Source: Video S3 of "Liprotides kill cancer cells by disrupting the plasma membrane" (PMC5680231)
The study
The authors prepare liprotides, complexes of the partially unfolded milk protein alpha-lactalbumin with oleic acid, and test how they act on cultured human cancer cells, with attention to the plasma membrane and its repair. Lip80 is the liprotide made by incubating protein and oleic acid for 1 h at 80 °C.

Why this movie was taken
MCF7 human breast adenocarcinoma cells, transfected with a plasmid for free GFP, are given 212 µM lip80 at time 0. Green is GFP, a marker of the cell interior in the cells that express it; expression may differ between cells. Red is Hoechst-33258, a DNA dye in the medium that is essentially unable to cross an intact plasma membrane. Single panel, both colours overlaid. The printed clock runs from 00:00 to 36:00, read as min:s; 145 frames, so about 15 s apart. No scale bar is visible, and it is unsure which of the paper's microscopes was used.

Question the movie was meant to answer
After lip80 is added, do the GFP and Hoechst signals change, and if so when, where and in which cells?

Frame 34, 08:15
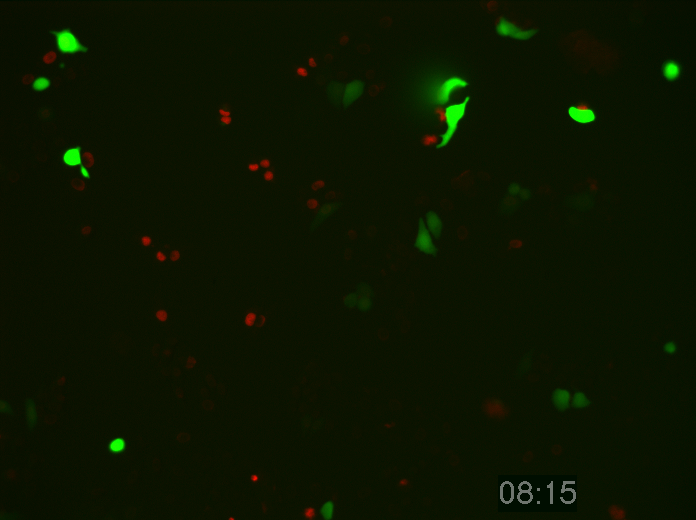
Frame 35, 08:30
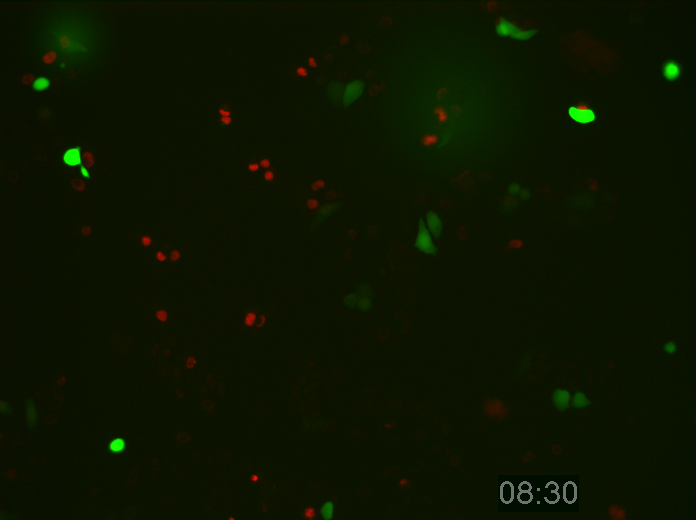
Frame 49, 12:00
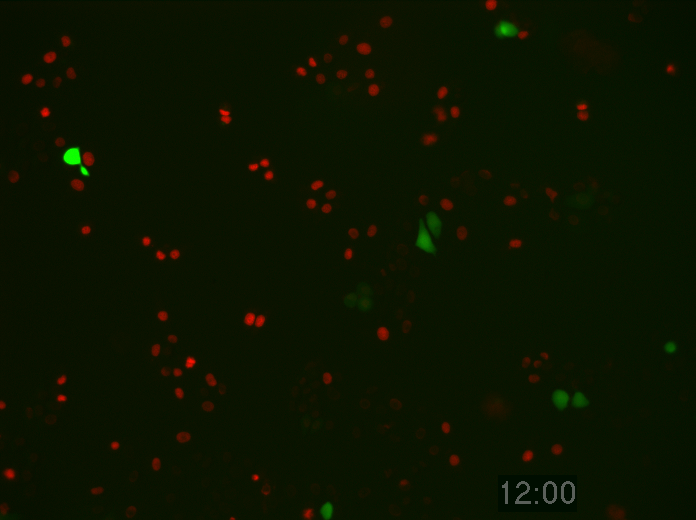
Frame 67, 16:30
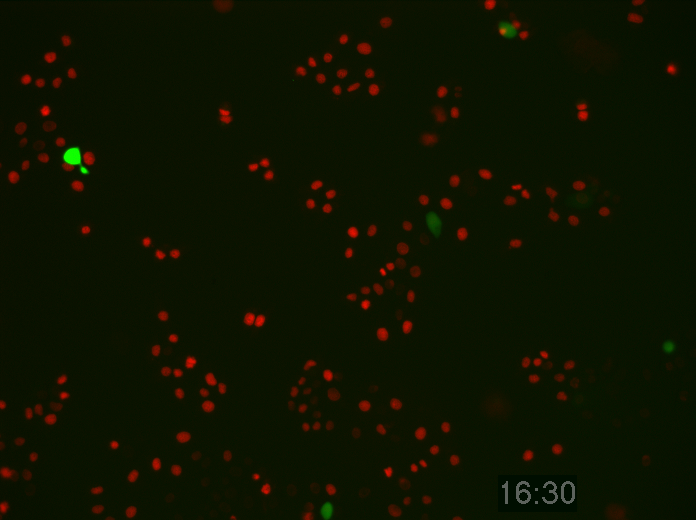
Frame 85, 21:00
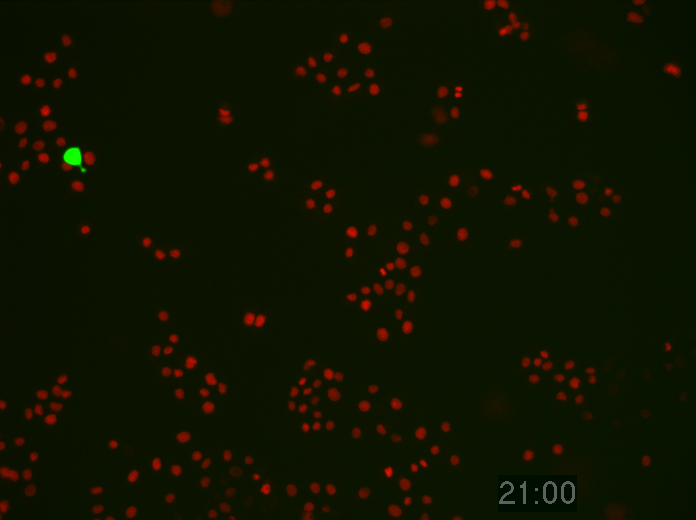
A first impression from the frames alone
Faint phase starts together but lasts from about a minute to over twenty: some cells may be resealing in it. Faint staining appears in many nuclei from about 05:00, yet rupture spreads over more than 25 minutes, and two nuclei at the right edge are still at about a tenth of the usual level at 36:00. Hoechst binds DNA tightly, so staining roughly integrates dye entry; a nucleus that stays faint and flat implies an opening that closed or became very small, whereas a constant leak should give a steady rise. This could be an indirect sign of repair, which the movie otherwise cannot show. I have not measured the slopes.

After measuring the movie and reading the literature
Cells leak dye slowly for minutes before bursting
After lip80, most measured nuclei slowly take up a normally excluded DNA dye from about five minutes on, well before a sudden bright rise, and in 170 of 176 nuclei with a long enough slow phase the dye was still rising in its second half, so the slow phase gives little sign of cells sealing themselves.

The key tests of resealing cannot be run here: there is no untreated movie, no calcium reporter, no cell known to reseal and no set of dyes of different size. I also did not inject artificial plateaus to test sensitivity. What follows is about dye kinetics; mechanism is inferred.

Amplifying the red channel of S3 shows faintly stained nuclei from about 5 min. Across 215 nuclei, faint staining begins at a median of 5.0 min (IQR 4.25-5.75) and the steep rise at 12.5 min, in a few near 30. The faint phase lasts 6.75 min at the median, over 20 min in 5 of 210, and reaches about 7% of final brightness. It is real, but its start is shared only roughly (onset v steep time, rho 0.57).

Resealing as its cause is not supported. Of 176 nuclei with a long enough faint phase, 170 were still rising in its second half; 132 accelerated, 44 did not, and 7 slowed to a third or less. Lowest five-minute slopes match a simulated constant leak at the median (0.87 v 0.85), with a small low tail: 12 v 5 of 102 below half. The right-edge nuclei slow but still rise at 0.10-0.13 per min. A few individual cells may therefore slow or close their leak.

Other movies point the same way. Without calcium the faint phase lasts about 10 min in S4's 69 nuclei and is clear in 2 of 3 GFP-holding cells of S7, weak in the third. With calcium, in S6, 3 of 3 bright cells take up dye while ANXA6 is diffuse; in the 3 cells where ANXA6 reaches the membrane, at about 21-27 min, dye keeps rising. Against my reading, none of those three reached a steep rise by 30 min while a non-expressing neighbour did, and cell C flattened without recruitment. Repair that slows entry stays open, as the paper's calcium and knockdown assays suggest.

The best reading is a graded small-solute leak followed by lysis, consistent with HAMLET making vesicles leak. Its main rival is KCa3.1-linked Hoechst 33258 uptake in living cells, the nearest published result. What is left as new is the single-cell timing under a liprotide, also without external calcium.

The paper's Fig 5c,d show faint nuclei in GFP-holding cells without comment; Fig 2c gives four frames of S3 and no traces.

A by-product deserves a separate look: ANXA6-GFP enters nuclei abruptly at 6-10 min in S6, in only a handful of cells and with no literature search made.

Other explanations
(1) Ca2+/annexin resealing as the cause of the faint phase. For: about 7 more slow-window nuclei than the constant-leak simulation, 7/176 strong slowdowns, right-edge nuclei; 0 of 3 ANXA6-recruited cells burst by 30 min; the paper's Ca2+ and ANXA6 knockdown death assays. Against: 170/176 still rising, faint phase present without Ca2+, ANXA6 diffuse through most of it, dye entry continuing after recruitment in 3 of 3. About 5% as the general cause; about 15% that a few individual cells reseal. Repair that only slows entry is not excluded. S4 v S5 is not a fair duration test, because S5 ends near 35 min with most nuclei still rising slowly and its dye levels differ.
(2) Regulated Hoechst 33258 uptake linked to KCa3.1 in living cells (PMC7948979), driven by raised cytosolic Ca2+, in PI-negative cancer cells. For: small-dye entry with protein held. Against: persists in Ca2+-free medium, though stored Ca2+ could serve; untested in MCF7 here. About 20%.
(3) Slow passive entry of an 'essentially impermeable' dye. Against: traces are flat for about 5 min and then bend upward, though the dye was added before treatment; a published control in cervical cells saw minimal entry in 20 min. No untreated movie here. About 10%.
(4) Glare or drift. Explains step-like objects beside bright nuclei, not nucleus-shaped staining before any bright neighbour.

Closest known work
Nearest opened: PMC7948979, Hoechst 33258 accumulating slowly in nuclei of PI-negative cervical cancer cells via KCa3.1. Same dye and same entry before lysis; different trigger, raised cytosolic Ca2+ required, no later lysis step in the passages read. What is left as new: single-cell timing of slow entry then a steep step under a liprotide, also without external Ca2+. PMC5680231 (source, opened): same movies and the Ca2+/ANXA6 protection claim; no single-cell kinetics. PMC2826418 (opened): HAMLET makes lipid vesicles leak; no live-cell time course in the passages read. PMC5509797 (opened): PI kinetics with and without Ca2+ after listeriolysin as a repair readout; the finder's logic, but population averages and a pore toxin. PMC4942495 and PMC5696365 (abstract openings only): dye entry after laser wounding as repair kinetics; annexins A4/A6 in hole closure.

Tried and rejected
Drift: shifts mostly under 0.5 px, largest about 1.5 px near frame 21. No duplicate frames in S3. Flat windows v simulated constant leak: no difference at the median, a small excess in the low tail (12 v 5 of 102 below half). Late faint objects in S3: many are step-like halos beside bright nuclei, not nuclei. S2: black clipped, so its fitted values are not used. S5: no steep step in most cells, so its 'steep' times are not comparable. S7 after about 20 min: focus changes corrupt Hoechst levels, so the faint phase was read only before that, and jumps near 13 min coincide with a break in the trace. Not done: injected-plateau sensitivity test, positive control for resealing, per-cell GFP v Hoechst in S3, movie S1.

